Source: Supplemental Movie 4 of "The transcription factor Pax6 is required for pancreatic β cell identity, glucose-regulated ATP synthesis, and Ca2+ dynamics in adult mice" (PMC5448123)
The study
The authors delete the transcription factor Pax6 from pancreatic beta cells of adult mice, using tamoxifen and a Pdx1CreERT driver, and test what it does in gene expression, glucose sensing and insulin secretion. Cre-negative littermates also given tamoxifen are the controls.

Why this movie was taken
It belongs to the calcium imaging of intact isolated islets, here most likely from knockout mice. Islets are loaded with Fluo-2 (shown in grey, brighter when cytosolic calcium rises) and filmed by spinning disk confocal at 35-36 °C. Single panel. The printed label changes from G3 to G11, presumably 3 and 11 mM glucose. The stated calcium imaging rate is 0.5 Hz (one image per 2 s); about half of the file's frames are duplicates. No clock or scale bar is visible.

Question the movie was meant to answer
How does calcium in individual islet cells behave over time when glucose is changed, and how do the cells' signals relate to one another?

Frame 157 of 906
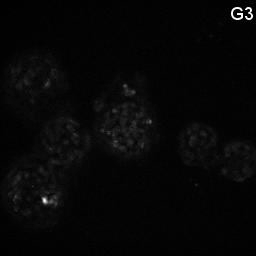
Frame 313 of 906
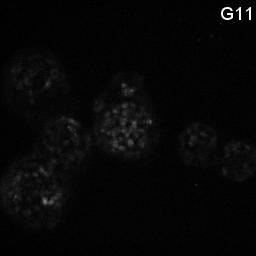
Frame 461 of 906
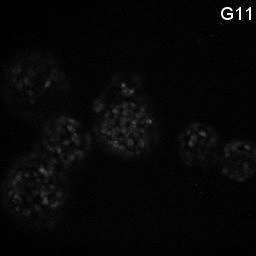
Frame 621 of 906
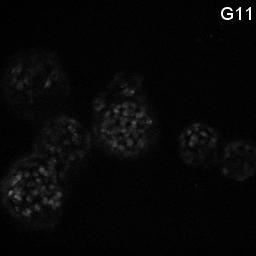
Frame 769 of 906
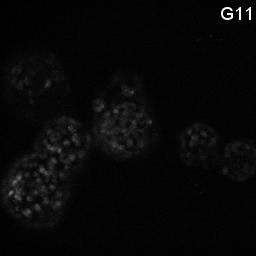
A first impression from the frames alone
The corner active in low glucose lights again near the start of high-glucose clusters: a candidate initiation site. Frames: this corner pulses at 3 mM (155-157). It is bright again at 313, when the islet first begins to pulse, at 517 while most of the islet is dim, and at 750 when it is the brightest part of the islet. The kymograph places 313, 517 and 750 near the start of three clusters. Inference: cells already excitable at 3 mM may act as first responders or pacemakers that reach threshold first in each slow cycle. Known: first-responder and leader beta cells have been described in islets. What is unusual is that low-glucose activity might predict the later initiation site, possibly through weaker KATP restraint or local paracrine drive. The corner is also bright at 698, late in a cluster, so it is not exclusive to onsets, and note 8 records a different early edge.

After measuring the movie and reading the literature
Low-glucose corner cells do not start bursts
At the edge of one Pax6-deficient islet, two adjacent spots fire on their own in low glucose and keep a separate rhythm in high glucose, but they were clearly first at only one of six calcium bursts, no better than chance.

Not tested: cell identity, and what happens if the corner is silenced. The movie has no staining and one plane. The test that could be run, onset order over six clusters, came out against a consistent initiation site.

The first reader saw something real. At the lower-right edge of one islet of six, two adjacent spots flash together in 3 mM glucose and again in 11 mM. The pixels are the same, without drift or saturation to explain it. There are 22 events, each a plateau of nearly fixed height. A third neighbour joins only in high glucose.

If this corner started each cluster, it should come first. It was clearly first in 1 of 6 (frame 743). It preceded the islet-wide pulse in two more (313, 383), but other cells had already risen. At 513 and 885 the islet was already active, and at 621 it was already rising. Three of six clusters had a corner event in the ten frames before, against 1.7 expected, p=0.26. An occasional trigger therefore remains possible. Five of 22 events drew no islet response, two of them in low glucose where the islet is silent anyway.

Low-glucose activity did not predict early onset in this islet once a biased lag window was replaced by a symmetric one (rho -0.05, p=0.74; biased version -0.47). The other five islets gave no support, and one went the opposite way, though only one of them has several low-glucose-active cells.

What is seen is a largely separate rhythm. The corner correlates 0.05 with the rest of the islet, while ordinary cells correlate near 0.7. Its rate, after a pause, rises through high glucose from 1.1 to 4.4 events per 100 frames. Within clusters, 8 of 14 events come one image after an islet pulse, but 7 of 14 also come three images before the next. Weak phase-locking is suggested; who influences whom is not resolved.

The nearest known result is the peripheral cells of PMC3554663, active at lower glucose, faster in high glucose, unsynchronised with beta cells and assigned to delta cells. What remains new is one example in a Pax6-deleted islet. Control islets also contain cells with low-glucose transients (15 of 112 peaks), so Pax6 loss need not be the cause. Delta identity is a guess; weakly coupled or altered beta cells are a serious alternative.

The source paper shows coordinated knockout bursts and leaves pacemaker cells as a future question. I found no mention of this corner, and Fig 4 has no somatostatin stain to identify it.

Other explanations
1. Fixed pacemaker or first responder (about 7%). For: 743; earlier than the islet-wide pulse at 313 and 383. Against: late at 513 and 885, no lead at 621, other cells earlier at 307 and 375, events that recruit nobody.
2. Occasional trigger when the islet is near threshold (about 15%). For: 3 of 6 clusters have a corner event within 10 frames before. Against: 1.7-1.8 expected by chance; at 743 the touching middle islet pulses at 747 together with this islet's upper cells, before the islet-wide pulse at 753. Not excluded with six clusters.
3. Identity, alpha cells (about 20%): edge position and low-glucose activity fit; the rising rate in high glucose does not.
4. Identity, weakly coupled or identity-altered beta cells (about 30%): Pax6 loss lowers insulin staining (Fig 4). Not excluded.
5. Artefact (<3%): drift, glare and saturation do not explain it; the bright cell fades smoothly while the corner keeps firing.

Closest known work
Nearest: PMC3554663 (opened by keyword). In mouse slices, peripheral 'type 4' cells oscillate in 6 mM glucose, speed up in 12 mM and do not synchronise with beta cells; the authors assign them to delta cells. Same: edge position, lower-glucose activity, speeding up, independence. Differs: 3 mM, isolated Pax6-deleted islet, two spots firing together. What is left as new is one instance in a Pax6-deleted islet.
PMC6697679 (opened by keyword): delta cells have long processes, are uncoordinated at basal glucose and respond to glucose. Differs: in vivo imaging.
PMC5767697 (opened by keyword): beta-to-delta electrical coupling. A possible basis for weak phase-locking; untested here.
PMC9506623 (opened by keyword): excitable, weakly coupled first responders lead first-phase calcium. Differs: their lead is measured; here it is not above chance.
PMC11820133 (opened by keyword): peripheral wave-starting cells change between oscillations, in line with the shifting starts here.
PMC4676685 (opened by keyword): Pax6 loss shifts beta cells toward ghrelin and somatostatin cells increase; I saw no calcium data in the passages read.

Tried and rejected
- Activity versus lag in this islet: rho -0.47, p=0.001, and -0.35, p=0.04 without the corner. Both used the first crossing in a window reaching further back than forward, which makes free-running cells look early. With symmetric nearest-onset lags: -0.05, p=0.74.
- Other islets, symmetric window: Mid 0.36 (p=0.09), TL -0.10, Big -0.10, R2 0.24, R1 0.64 (p=0.03, active cells later). None supports early starting; Mid and Big have no strongly low-glucose-active cells and R1 and R2 one each, so only LL and TL really test it.
- Per-cluster ranks: all p at or above 0.13, although c1's own latencies were negative in three clusters.
- One-way influence of islet on corner, claimed in my first draft: withdrawn, since the opposite lag is nearly as frequent. The c1-triggered average had p=0.004 at both a preceding and a following islet rise; phase clustering p=0.03-0.04.
- c4 (57,204), also in the corner, flickers in low glucose but follows the islet in high glucose (r=0.76).

